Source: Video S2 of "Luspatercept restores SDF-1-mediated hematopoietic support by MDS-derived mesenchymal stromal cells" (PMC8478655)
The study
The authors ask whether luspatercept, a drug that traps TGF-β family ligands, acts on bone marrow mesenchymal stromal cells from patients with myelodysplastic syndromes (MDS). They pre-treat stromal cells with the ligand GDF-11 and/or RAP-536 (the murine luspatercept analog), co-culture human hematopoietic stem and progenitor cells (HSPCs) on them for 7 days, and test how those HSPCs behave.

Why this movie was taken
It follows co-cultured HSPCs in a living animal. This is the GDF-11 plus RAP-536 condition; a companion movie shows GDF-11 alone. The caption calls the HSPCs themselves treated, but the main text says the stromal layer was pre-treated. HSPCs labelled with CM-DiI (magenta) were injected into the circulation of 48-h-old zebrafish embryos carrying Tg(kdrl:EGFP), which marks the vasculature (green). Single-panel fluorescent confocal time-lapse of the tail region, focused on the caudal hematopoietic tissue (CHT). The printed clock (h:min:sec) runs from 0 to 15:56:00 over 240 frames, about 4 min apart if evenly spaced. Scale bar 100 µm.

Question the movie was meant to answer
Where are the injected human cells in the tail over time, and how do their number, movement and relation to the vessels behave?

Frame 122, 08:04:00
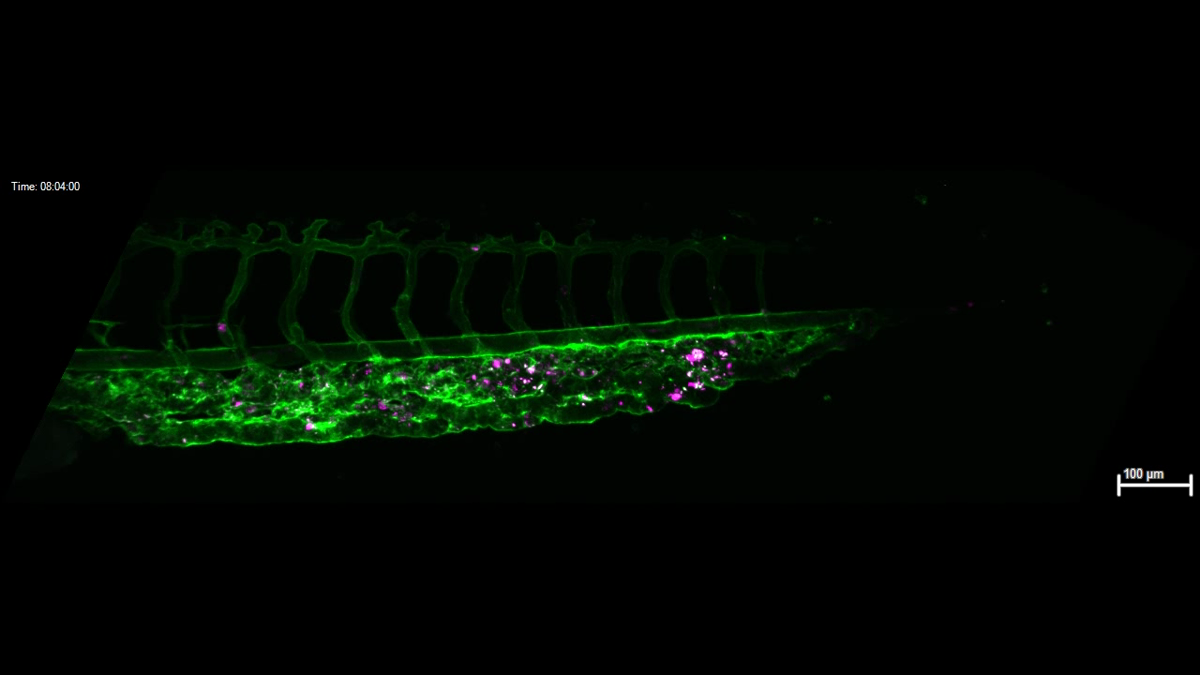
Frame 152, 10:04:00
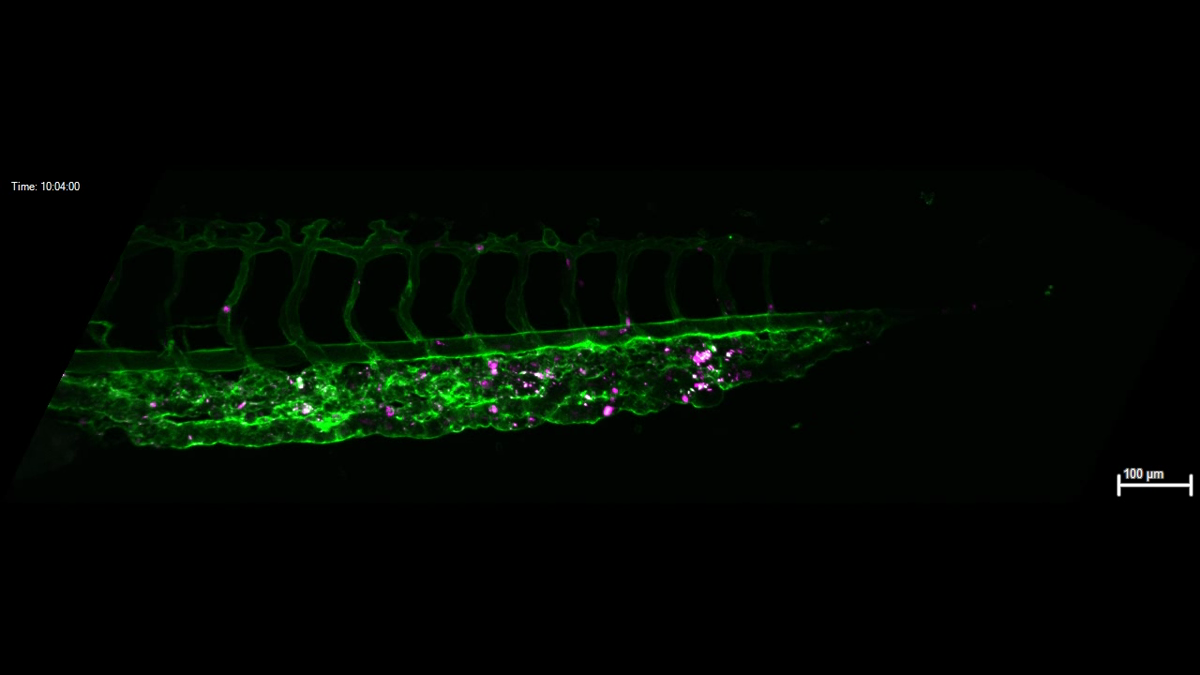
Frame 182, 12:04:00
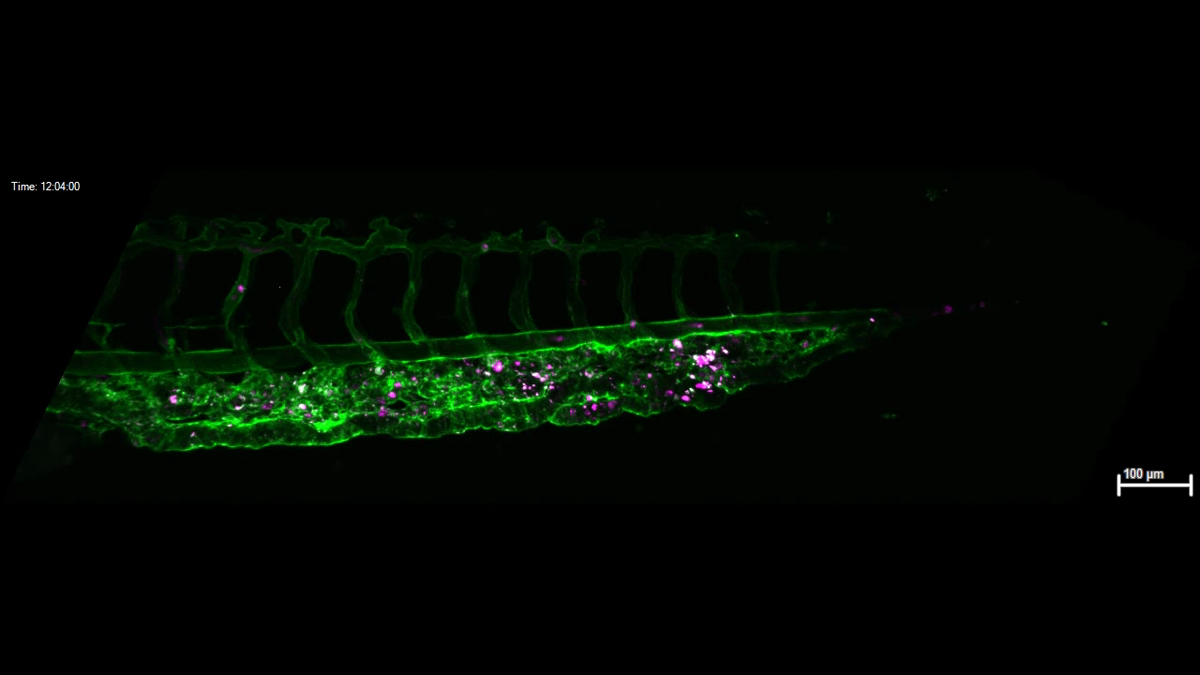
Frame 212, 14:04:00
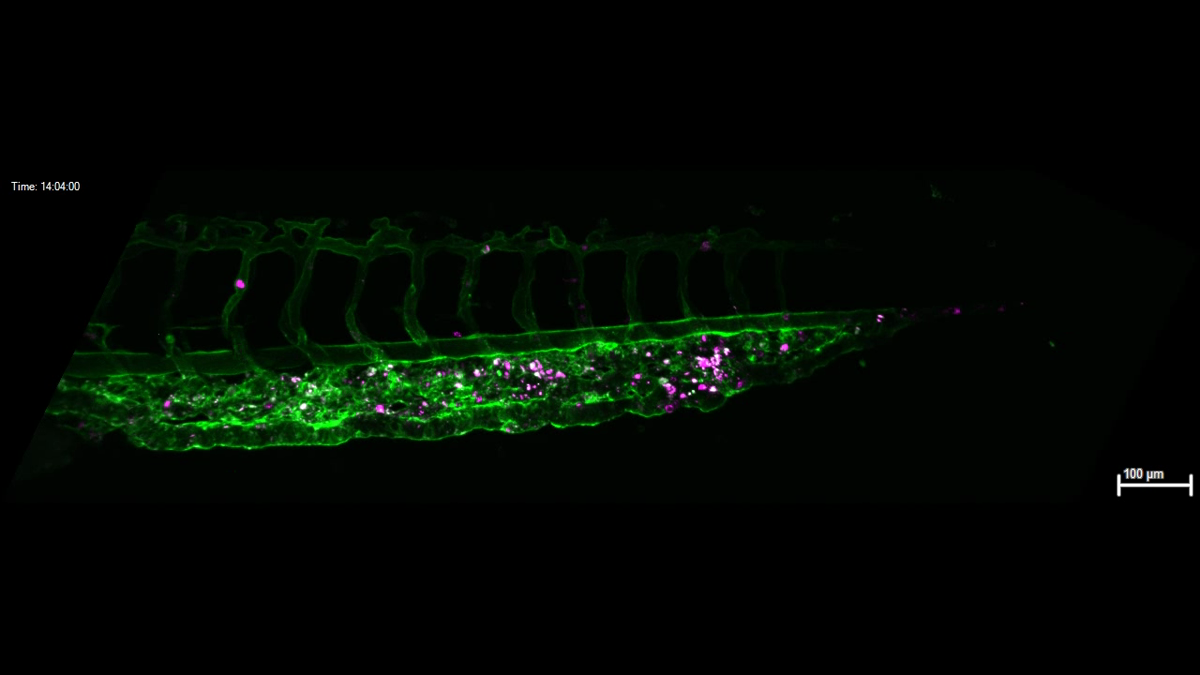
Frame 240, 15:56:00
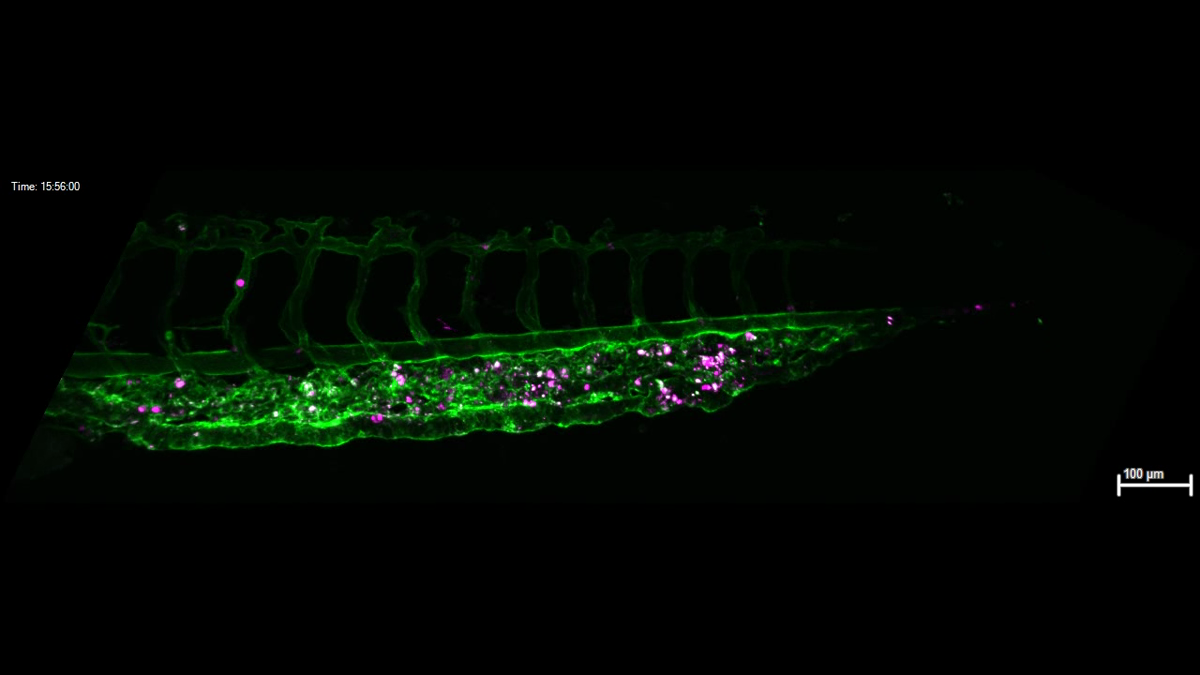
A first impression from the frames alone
A pocket beside one tissue island is vacated by one human cell and then occupied by another, suggesting a reusable arrest site. Seen: the HSPC that braked by 07:56 stays beside a small EGFP-free island until about 12:48, then leaves. A second bright CM-DiI body, resting roughly 20-30 µm dorsally in the sampled frames from about 12:04, lies within about 10 µm of the vacated place by 14:04. By 14:32 it has stretched and shifted headward. Two other bright cells had slowed side by side in the same channel at 05:52-06:20. Inference: the pocket itself, through local stroma, endothelial ligand or a narrowing, holds cells, and one occupant may exclude another. The notes followed these cells separately and did not test for reuse of a site. Chance is possible because the plexus becomes crowded late.

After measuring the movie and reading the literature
A second cell passes a vacated resting spot
One dye-labelled cell rested for about five hours beside a small gap in a zebrafish's tail veins and left; more than an hour later a different dye-bright body crept through the same spot, which is no more than chance predicts in a crowded tissue and does not show a special holding place.

Human blood stem and progenitor cells injected into a zebrafish embryo drift into the venous plexus of the tail, where some stop. The first reader proposed that one spot beside a small EGFP-free island held one cell, was vacated and was then occupied by a second, hinting at a reusable pocket. What follows concerns one site in one embryo. Depth, cell identity and cause could not be tested: the movie is a flat projection with no host-cell marker.

The first half holds. A ring-shaped CM-DiI-positive cell reaches the island's headward-ventral edge at frames 117-118 and stays within a few micrometres to about frame 192, five hours by the printed clock. Three frames later it is 45 µm away in the ventral channel.

The second half is misread. The dorsal cell wanders 16-36 µm from the site and is lost after frame 206; it may be the body that passes 13 µm away at frame 207. The body seen at 14:04 is a newcomer. It appears at the dorsal edge of the plexus at frame 207, passes 5.5 µm from the site at frame 211 and is 27 µm off by frame 215. Sampled frames hid the swap. Brief bright visits follow at frames 223-224 and 230-234, but none resembles the five-hour stay. Between frames 193 and 210 no bright cell-sized body lies within 10 µm, although dye debris remains.

Is this more than chance? Counting bright bodies only, 13-31% of random nearby points are visited at least as much by frame 215, and 10-20% by the end, without correcting for choosing the site after the event. Across the main movie, vacated resting sites do show excess reuse (17 of 33 against 7.2 expected; 3-6 at stricter settings, of borderline significance). Outside two crowded tailward clusters it falls to 3 of 10 against 1.5, then 0 of 6 and 0 of 4, and the companion movie shows no excess. That identity swaps in the clusters cause the excess is my inference, and the cluster-free test has only about 35% power for a true reuse of 30%. Moderate reuse therefore remains possible, but this event does not show it.

The paper plots only counts, and its stated 10-minute interval conflicts with the 4-minute clock. Lodging in endothelial pockets, with several cells in one niche, is already published (PMC9391045). Dye can pass to host cells (PMC10353338).

Verdict: a real five-hour dwell, a misidentified second cell and brief visits that fit chance. The reusable-site and exclusion readings are not supported.

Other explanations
1) Reusable adhesive or structural pocket (about 12%). For: A stays 5 h; bright bodies come within about 10-11 µm at frames 211, 223-224, 230, 231, 234; excess in the crowded clusters. Against: 0 of the later visitors dwells remotely as long as A; no excess beyond chance at this site or in the other movie. 2) C and later visitors are host phagocytes, or are drawn by A's debris (about 13%). For: EGFP-overlapping dye debris stays; C's thresholded area is 66-138 px against A's 48-80 (merging with debris may inflate it); it crosses at 13-18 µm per frame, about 3-4.5 µm/min; DiI transfer is documented (PMC10353338). Against: no macrophage marker; debris was already there before A left; human cells could look the same. 3) Different depths in a flat projection: not excluded, compatible with any of the above. 4) One occupant excludes another: no test. B stayed 16 µm or more away both before and after A left, which is evidence against A being what kept it out. The two earlier bright cells (frames 84-98) paused about 30 px (40 µm) tailward of this site, so they are not a third use of it.

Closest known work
Nearest: PMC9391045 (opened by find passages): zebrafish HSPCs lodge in pockets of endothelial cells with one stromal cell, as seen before in the CHT (citing Tamplin 2015), and three putative HSPCs, likely independent clones, share one kidney niche. Same: long lodging and a shared niche. Different: endogenous cells, simultaneous rather than successive. Left as new would be successive use of one spot by injected human cells, which this movie does not establish. PMC8222393 (opened): plexus regions with permissive flow favour tumour-cell arrest; regional, tumour cells. PMC10503216 (opened): neutrophils prefer endothelial hotspots, with ICAM1/2 involved; exit sites rather than lodging. PMC6456621 (abstract only): preferred neutrophil extravasation sites. PMC7411039 (opened): imaging method cited by the source; leukaemic and breast cells in zebrafish, macrophage contact; no site reuse in the passages read. PMC10353338 (opened): DiI transfer and dead-cell labelling.

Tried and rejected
Threshold occupancy maps gave huge apparent reuse (58/79 against 16 expected); rejected because static bodies flicker around the threshold, so the same body counts as a revisit. Site intensity alone: debris keeps it high and at LoG>60 fakes occupancy at frames 200-238. Automatic tracks swap identities in crowds and miss A's departure at stricter settings, so A, B and C were checked by eye and with seeded following. B as the second occupant: rejected. 'The site stood wholly empty': narrowed to no bright cell-sized body, since debris stays and a body passes 13 µm away at frame 207. The duplicate-frame check gave impossible negative differences and is not used.

